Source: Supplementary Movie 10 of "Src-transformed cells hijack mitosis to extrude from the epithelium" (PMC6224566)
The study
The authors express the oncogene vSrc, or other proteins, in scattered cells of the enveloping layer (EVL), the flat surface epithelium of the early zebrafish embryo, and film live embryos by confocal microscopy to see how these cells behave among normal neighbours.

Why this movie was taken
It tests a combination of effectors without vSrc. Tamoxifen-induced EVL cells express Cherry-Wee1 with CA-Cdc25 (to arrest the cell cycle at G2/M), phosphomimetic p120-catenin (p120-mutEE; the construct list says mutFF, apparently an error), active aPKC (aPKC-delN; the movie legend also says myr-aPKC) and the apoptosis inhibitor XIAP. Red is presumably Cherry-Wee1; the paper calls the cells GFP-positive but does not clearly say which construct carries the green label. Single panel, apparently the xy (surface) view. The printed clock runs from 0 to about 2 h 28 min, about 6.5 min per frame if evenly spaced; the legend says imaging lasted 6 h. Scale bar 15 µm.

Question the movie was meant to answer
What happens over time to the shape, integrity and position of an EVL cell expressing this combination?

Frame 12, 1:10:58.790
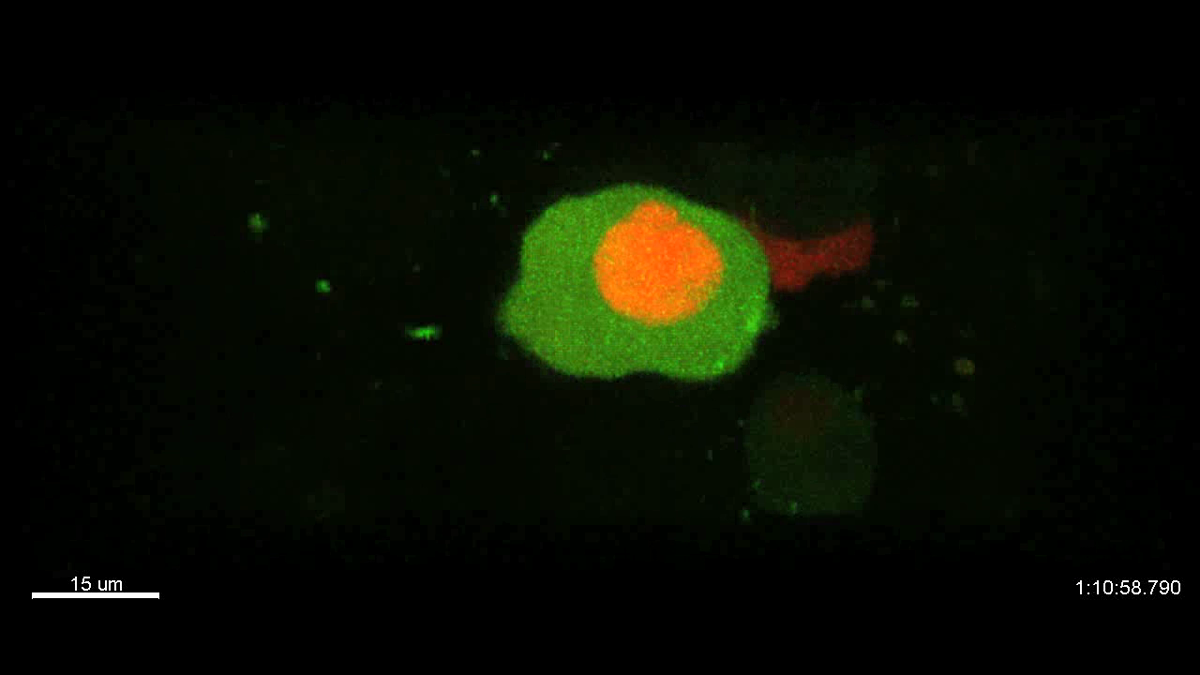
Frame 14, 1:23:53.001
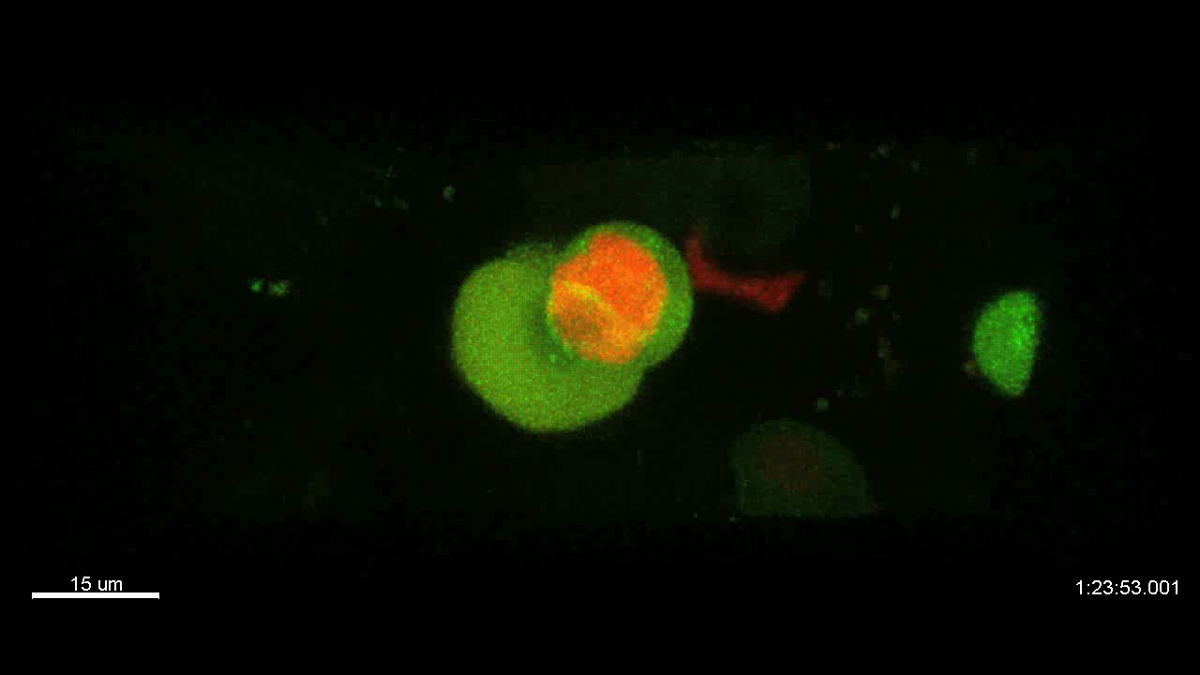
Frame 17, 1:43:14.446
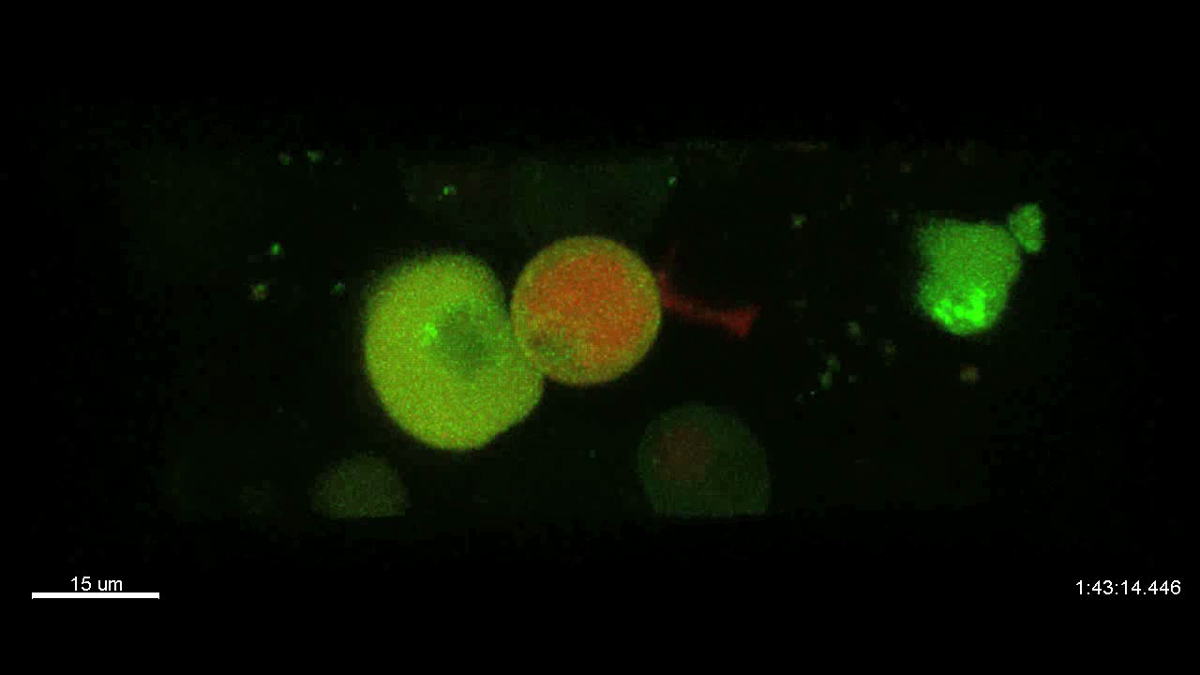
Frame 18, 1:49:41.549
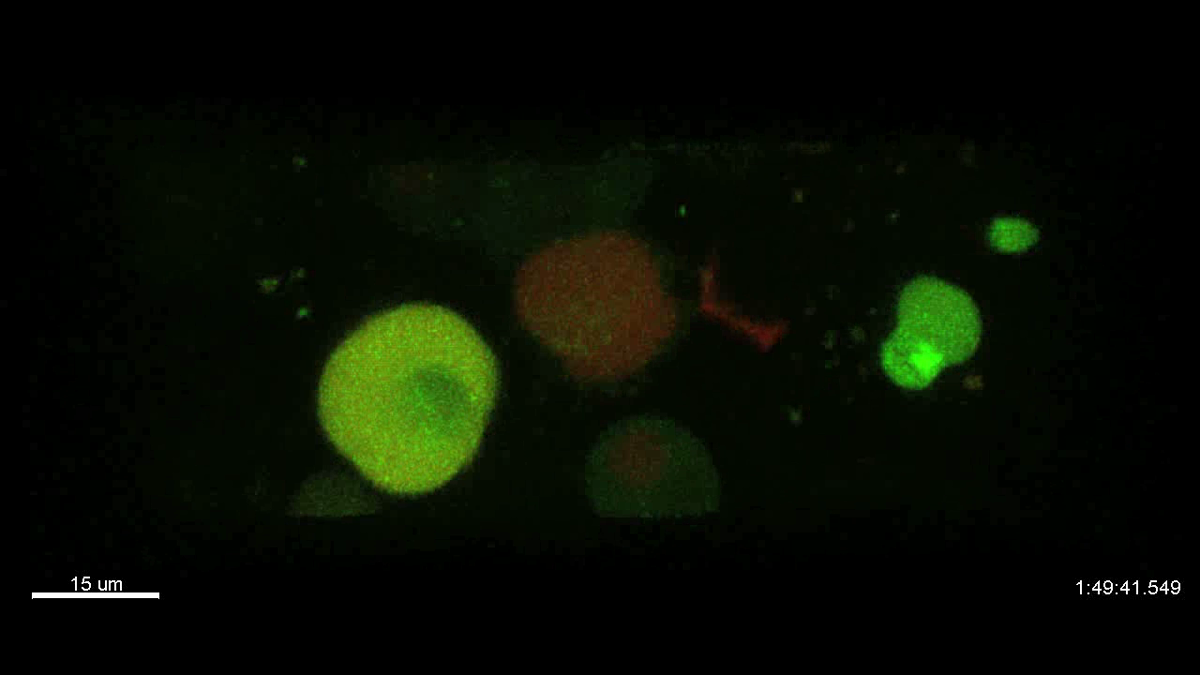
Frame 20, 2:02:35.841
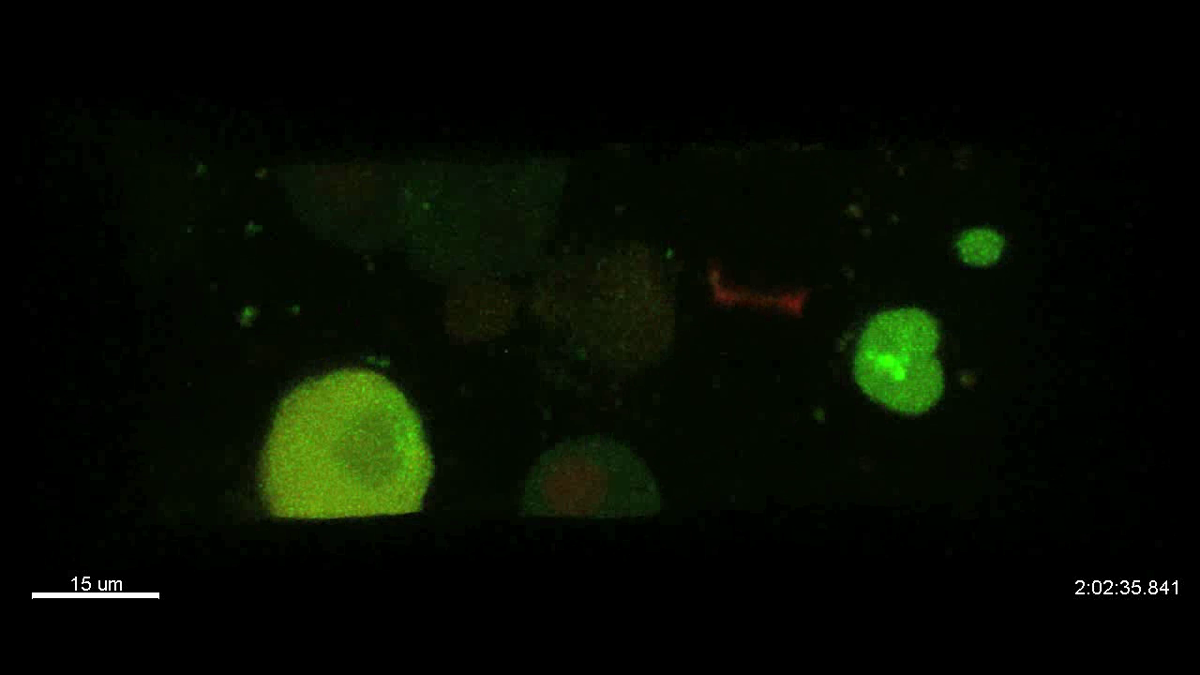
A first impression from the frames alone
The sheet appears to spring back when the cell breaks, as if the sinking half had been towed by the deep layer. Seen: from 1:24 to 1:43 the strip and nuclear body creep in the same direction as the deep cell, but more slowly each interval. Between 1:43 and 1:50 the two halves come apart, and the strip reverses by about 4 µm (by-eye estimate) while the deep cell and cytoplasmic body continue the original way. The strip moves slightly further back, changes tilt, then stays almost still to the end. Stage or embryo drift cannot move two layers in opposite directions at once. Inference: the waisted cell bridged two sliding layers, the moving deep layer pulled on its basal half, and scission released tension stored in the EVL. Tissue shear could then help cut the bridge, in addition to cortical contraction. The strip recoils more than the nuclear body, so loss of the strip–nuclear body contact may also contribute.

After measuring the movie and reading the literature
Strip springs back as a splitting cell breaks
In one filmed cell, a thin red strip touching a splitting zebrafish surface cell springs back about 6.5 µm while deeper cells keep moving the other way; its release coincides with the bursting of the cell's upper fragment, so the proposed towing by deep cells is not established.

One strip beside one splitting cell springs back; it was not found in four other independent movies, of which only two could be measured, weakly. Why it springs back cannot be settled here: nothing was cut, frames are 6.5 minutes apart and the strip has no identifying label.

The motion itself is real. The strip creeps left with the cell, then between 1:43 and 1:50 moves 4.1 µm right, followed by 1.9, 0.45 and 0.15 µm. Its free end gives 3.3-3.4 µm with three thresholds. A deep cell and the basal half keep moving left by roughly 4 µm per frame. The side view of the same cell agrees. One speck stays still; two others shifted, one possibly by 3.5 µm left and one by up to 1.4 µm with the strip, so the surface reference is thin, though no single shift of the view explains opposite motions.

The first reader proposed that the deep layer towed the surface sheet through the waist and that scission released it. The evidence is divided. From 1:04 to 1:43 strip and deep cell speeds are opposed (r = -0.91, six intervals), and the strip's biggest step comes as the cell rounds up while the deep nucleus hardly moves. Yet in the three intervals with a clear waist the speeds covary (r = +1.0), as towing would predict. Neither sample is large enough to decide.

What the first reader missed is that the upper fragment bursts in the same interval: it loses more than half its fluorescence by 1:50 and collapses to a film by 1:56. The segmented halves are already apart at 1:43, before the strip turns, and a gap then opens between fragment and strip. I infer that the strip was held stretched and freed when the fragment burst, at about even odds, with a contribution from scission possible. Caspase staining of this combination is negative, so the burst is not shown to be apoptosis. The strip might be a shrinking neighbour or a dead remnant.

Figure 9 shows the strip without comment, and the passages and supplements I read do not discuss it. Surface-layer recoil after a laser cut, and bridges torn open by nearby events, are already described in this tissue (PMC8034978). What remains is a single spontaneous example.

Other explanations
1) First reader: deep layer tows the surface through the waist, scission releases it (about 18%). For: after f18 the layers clearly move apart in x; rebound comes within one frame of scission; r = +1.0 over f14-17 (n = 3). Against: r = -0.91 over f11-17 (n = 6) and -0.90 over f13-17 (n = 4), though before f14 the strip is a fast-shrinking patch, so its centroid is less reliable, and the cell was not yet waisted; halves are separate in the segmentation before the rebound; the strip moves more than the body it would be pulled through. 2) Scission unloads the apical body and bursting frees the strip, both contributing (about 20%). 3) Bursting pushes the strip (about 5%): a gap opens and motion continues after flattening. 4) Stage, view or embryo jump (about 4%): opposite motions and one still speck argue against; two specks moved. 5) About 3% other. Cross-cutting: the strip may be a dead remnant rather than live EVL; it appears abruptly at f11 and shrinks from 8642 to about 1300 px.

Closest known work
Nearest opened: PMC8034978 (passages read). EVL junctions cut by laser recoil as damped elastic fibres, and in MZrab25 mutants neighbouring divisions or basal extrusions appear to tear open cytokinetic bridges. Same: surface-layer recoil on loss of a loaded contact, tissue force on a bridge. Different: laser cut or in-plane daughter bridges, not a spontaneous rebound beside an apicobasally splitting cell. PMC6224566 (opened): same cell; apical parts of vSrc cells die after extrusion; no rebound. PMC5665469 (passages): force of extrusion rings in zebrafish embryonic epithelia, mentions other forces including deep cells; no rebound in passages read. PMC5364273 (passages): friction between EVL and deep cells tested in doming models and argued not to be decisive for yolk bulging there; different stage and question. PMC3008747 and PMC10366990: abstract openings only. Left as new: one spontaneous example beside a splitting cell.

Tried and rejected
Speck voting before f13 and on the left: too weak. Template tracking of six specks: one reliable, one jumping, four unreliable. Circle fits at f13 and f18 failed. Movie 1 junction tracking: local moves of 10-19 px are detected, mean residual near cell 1 at f110-125 under 2 px, no step reversal, but averaging would miss one recoiling neighbour; none seen by eye. Movie 9: while a fragment breaks up (f17-21) the neighbouring cell's nucleus drifts about 12 px without an abrupt step; no strip-like contact there, so weak.

